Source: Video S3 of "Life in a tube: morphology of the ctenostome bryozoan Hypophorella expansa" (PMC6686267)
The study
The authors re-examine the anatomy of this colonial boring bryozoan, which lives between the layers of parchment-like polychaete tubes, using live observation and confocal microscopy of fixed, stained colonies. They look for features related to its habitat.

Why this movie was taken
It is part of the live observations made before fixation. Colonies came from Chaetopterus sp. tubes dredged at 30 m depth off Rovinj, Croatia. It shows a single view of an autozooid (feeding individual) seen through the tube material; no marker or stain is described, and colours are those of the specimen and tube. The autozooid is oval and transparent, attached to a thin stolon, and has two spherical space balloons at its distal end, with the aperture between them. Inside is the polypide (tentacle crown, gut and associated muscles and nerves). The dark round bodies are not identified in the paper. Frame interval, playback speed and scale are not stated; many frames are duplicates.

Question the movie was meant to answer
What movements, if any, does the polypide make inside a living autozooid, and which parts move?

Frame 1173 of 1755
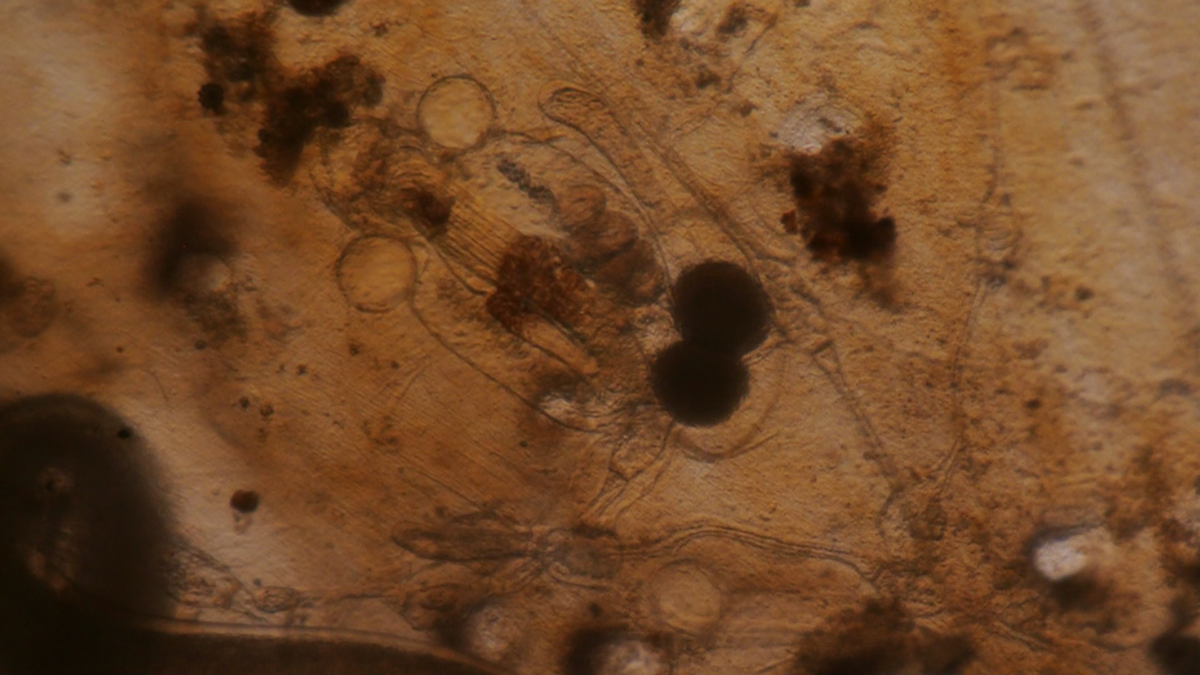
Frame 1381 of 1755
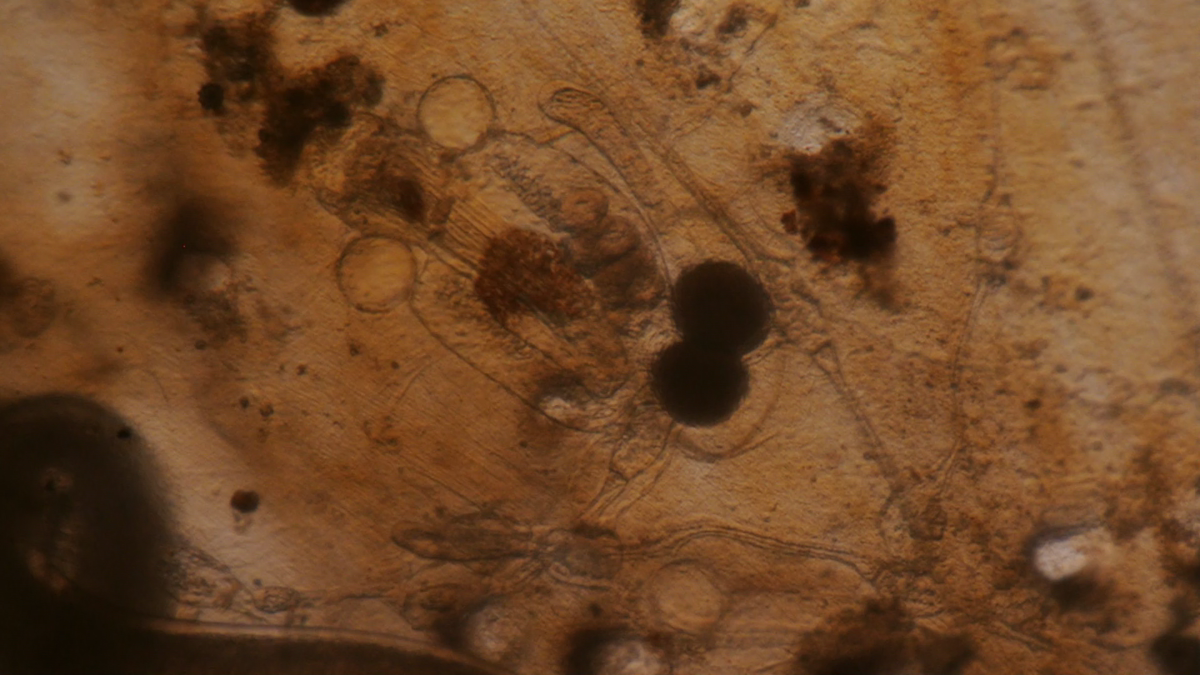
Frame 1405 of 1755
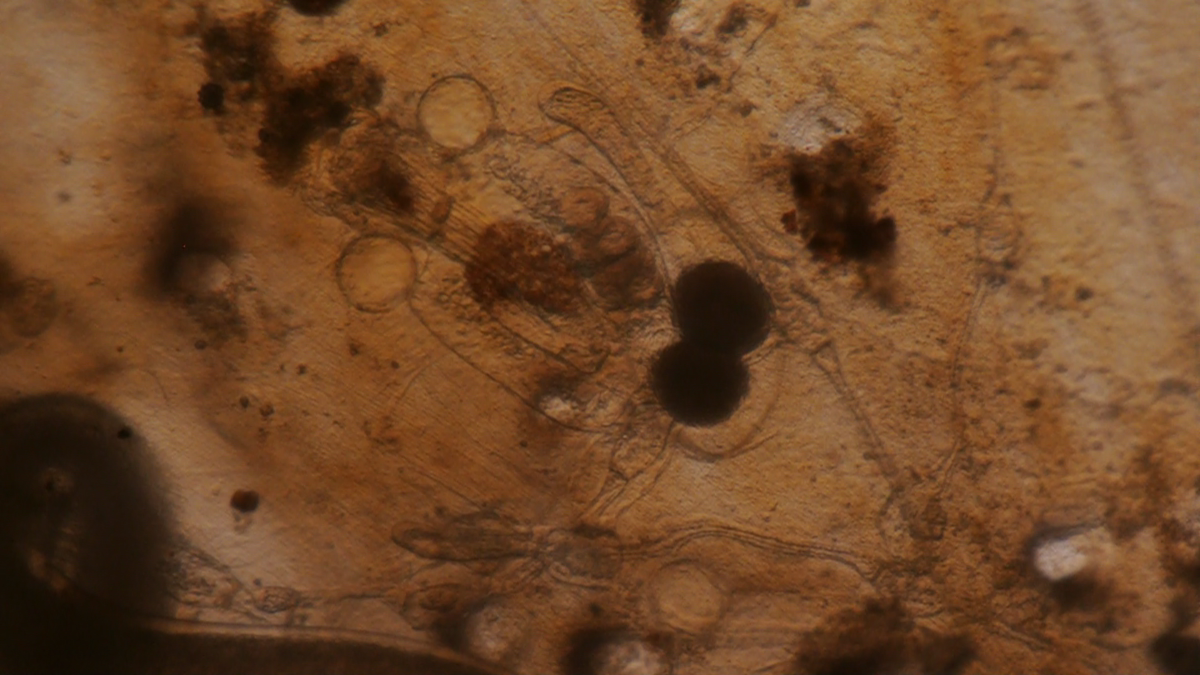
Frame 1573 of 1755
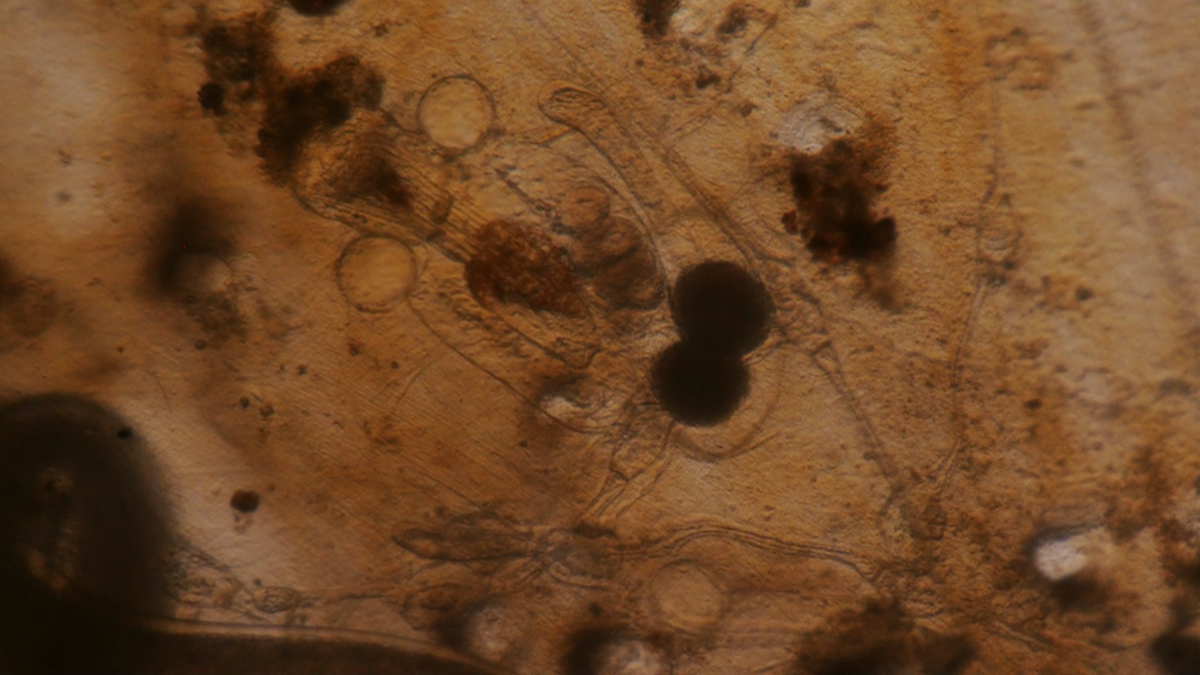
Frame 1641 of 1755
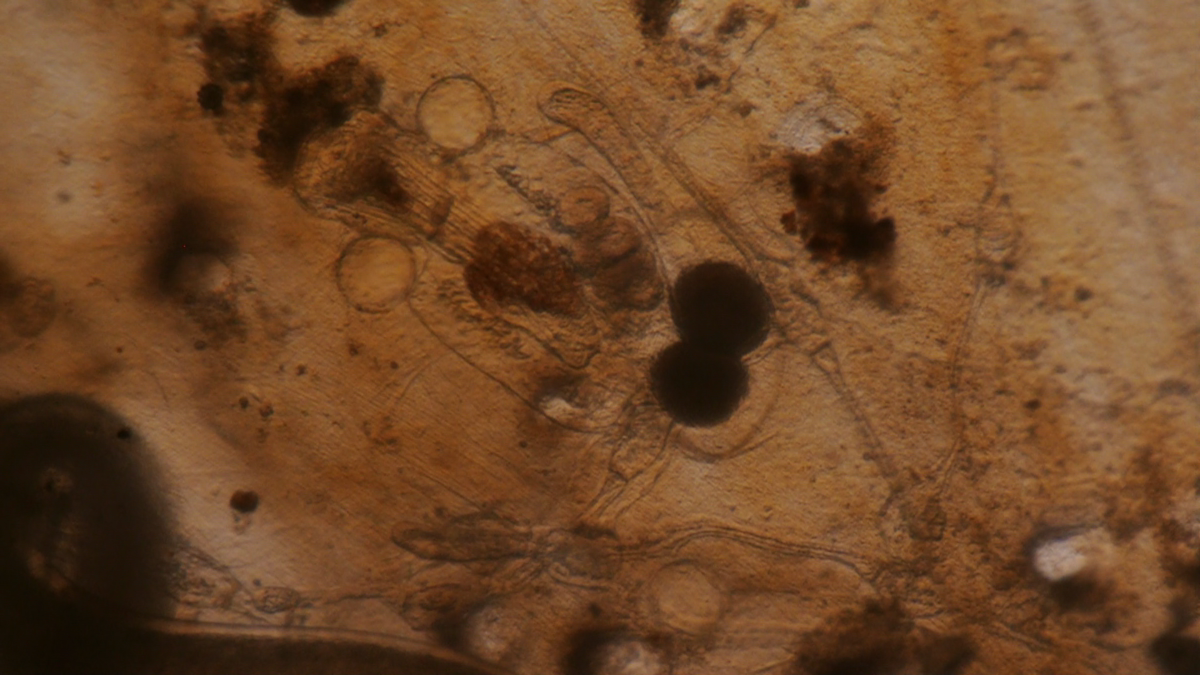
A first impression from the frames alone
Comb-like rows change only during the one push that is held. The row beside one balloon is compact and dark at 1352, breaks into fine wavy elements at 1381-1405, and is a thin line at 1452-1502, while nearby balloon rims stay sharp. The pushes near 89, 645 and 1045 show no comparable change, and all three later fall back. This suggests two modes of advance: retractor slackening, which does not hold, and an advance with parietal muscle engagement, which does. In other ctenostomes parietal muscles raise coelomic pressure. The identity of these elements as parietal bundles is inferred, and there is only one push of the second kind.

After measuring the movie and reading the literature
Flank muscles spread in one of four pushes
In one living tube-boring bryozoan, the flank muscles thought to build body pressure visibly spread in the largest of four forward pushes but not in the other three, and in a second animal two pushes with spread muscles still fell back.

Limits first: this rests on one zooid per movie, and nothing here measures muscle tension, fibre length along the viewing axis, or retractor state. Contraction and slackening are therefore inferred.

The comb-like flank rows are almost certainly parietal muscles: the paper labels such rows in live zooids, shows their F-actin bundles, and says they drive protrusion.

The rearrangement is real, in 1 of 4 pushes. Between frames 1375 and 1405 the compact row breaks into fine wavy elements, losing about a third of its darkness and widening from 5.9 to 8.2 px. Static structures keep their sharpness, and a gut-free patch of the opposite row changes too. The row is half changed at 1378, the gut half advanced at about 1384. The other 3 pushes leave the row unchanged (r 0.98-1.00) and all 3 fall back.

Several measurements go against the original claim. The row also loosens clearly at 394-421 and faintly at 886-901 with the gut still. The fourth push is the largest, so row change is confounded with size; its spread state ends by 1423 while the gut stays forward, and the gut slips a little before the end. The opening frames resemble the recovering row, hinting at an earlier unseen event.

Video S2 gives the test. In its 1 full protrusion the row spreads into similar elements, starting before the polypide moves much, and largely snaps back on retraction. This supports spreading as contraction, though some of the correlation shift there reflects a focus difference. Then, with a dark pellet tracking the polypide, it creeps forward at first with almost no row change. Two further advances with a spread row both fall back: pellet 300 to 327 px by frame 841, and 284 to 345 px by 960. The first borders on a focus change, and the second begins during one, but its fall is in steady focus.

Across both movies, 2 of 4 row-changed pushes hold and 0 of 3 unchanged pushes hold. So engagement does not guarantee a hold; whether it is needed for one stays open. After the 960 fall the row remains spread for over 100 file frames, recompacting by about 1150-1177. That is 1 of 3 withdrawals: at 743 the row snapped back at once, and at 841 focus prevents a reading.

Whether small pushes are a separate mode or weak, invisible parietal recruitment cannot be told. The mechanism is textbook and stated in the source paper; what remains is a live time course and partial separability of row and polypide. Side-view imaging of parietal and retractor length in several zooids would decide it. Interest is modest.

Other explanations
1) Graded recruitment of one mechanism, with the fourth push simply strongest and weaker parietal activity below detection: not excluded; about 40%. Size and row change are confounded in S3.
2) Spread waviness is slack or relaxation, with fibres buckling as the wall descends: for it, wavy outlines and loosening at rest (394-421); against it, fast onset ahead of the advance and presence throughout S2 full protrusion. About 20%.
3) Passive deformation by the gut: against, the row leads the gut and changes with a still gut. About 10%.
4) Focus or illumination artefact at 1375-1426: static sharpness flat and nearby structures 0.97-1.00, whereas true refocus at 1672 is obvious. About 3%. In S2 it is a real limit for 834-904; static correlation also shows a focus difference between its two reference periods (0.84-0.86 mutual), so part of the S2 correlation shift is focus.
5) Rows are spermatogenic or funicular tissue: position matches pm in Fig 1, and this zooid has an ovary. About 3%.

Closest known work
Nearest: PMC6686267 (opened). Same animal, rows and mechanism (parietal muscles drive protrusion). Left as new: a live time course, 3 of 4 pushes without visible row change, 2 of 4 row-changed pushes that fall back, and one case of a row staying spread after withdrawal. PMC5992719 (opened, passages): ctenostome parietal muscles are smooth transverse bundles used for eversion; no live timing in the passages read. PMC7317743 (opened, passages): parietal muscles compress flexible wall and raise coelomic pressure, retractors withdraw the polypide; general mechanism. PMC3097016, PMC10689564, PMC7263296: seen as search openings only. Older light-microscope literature was not reachable.

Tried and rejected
Focus, drift and illumination for 1375-1426 (rejected). Dark-pixel area for the gut was uninformative; replaced by an edge profile. The lower row as a whole is confounded by the adjacent gut; only a gut-free patch was used. 'Engaged row means held push' tested in S2 and not supported (2 of 4 hold). 'Row always stays spread after withdrawal' is contradicted by the snap-back at 743. Not run or not runnable: retractor length, fibre length in depth, F-actin in the same zooid, more zooids, Video S1. No conversion to seconds or micrometres; stored frames are every third (S3) and every seventh (S2).

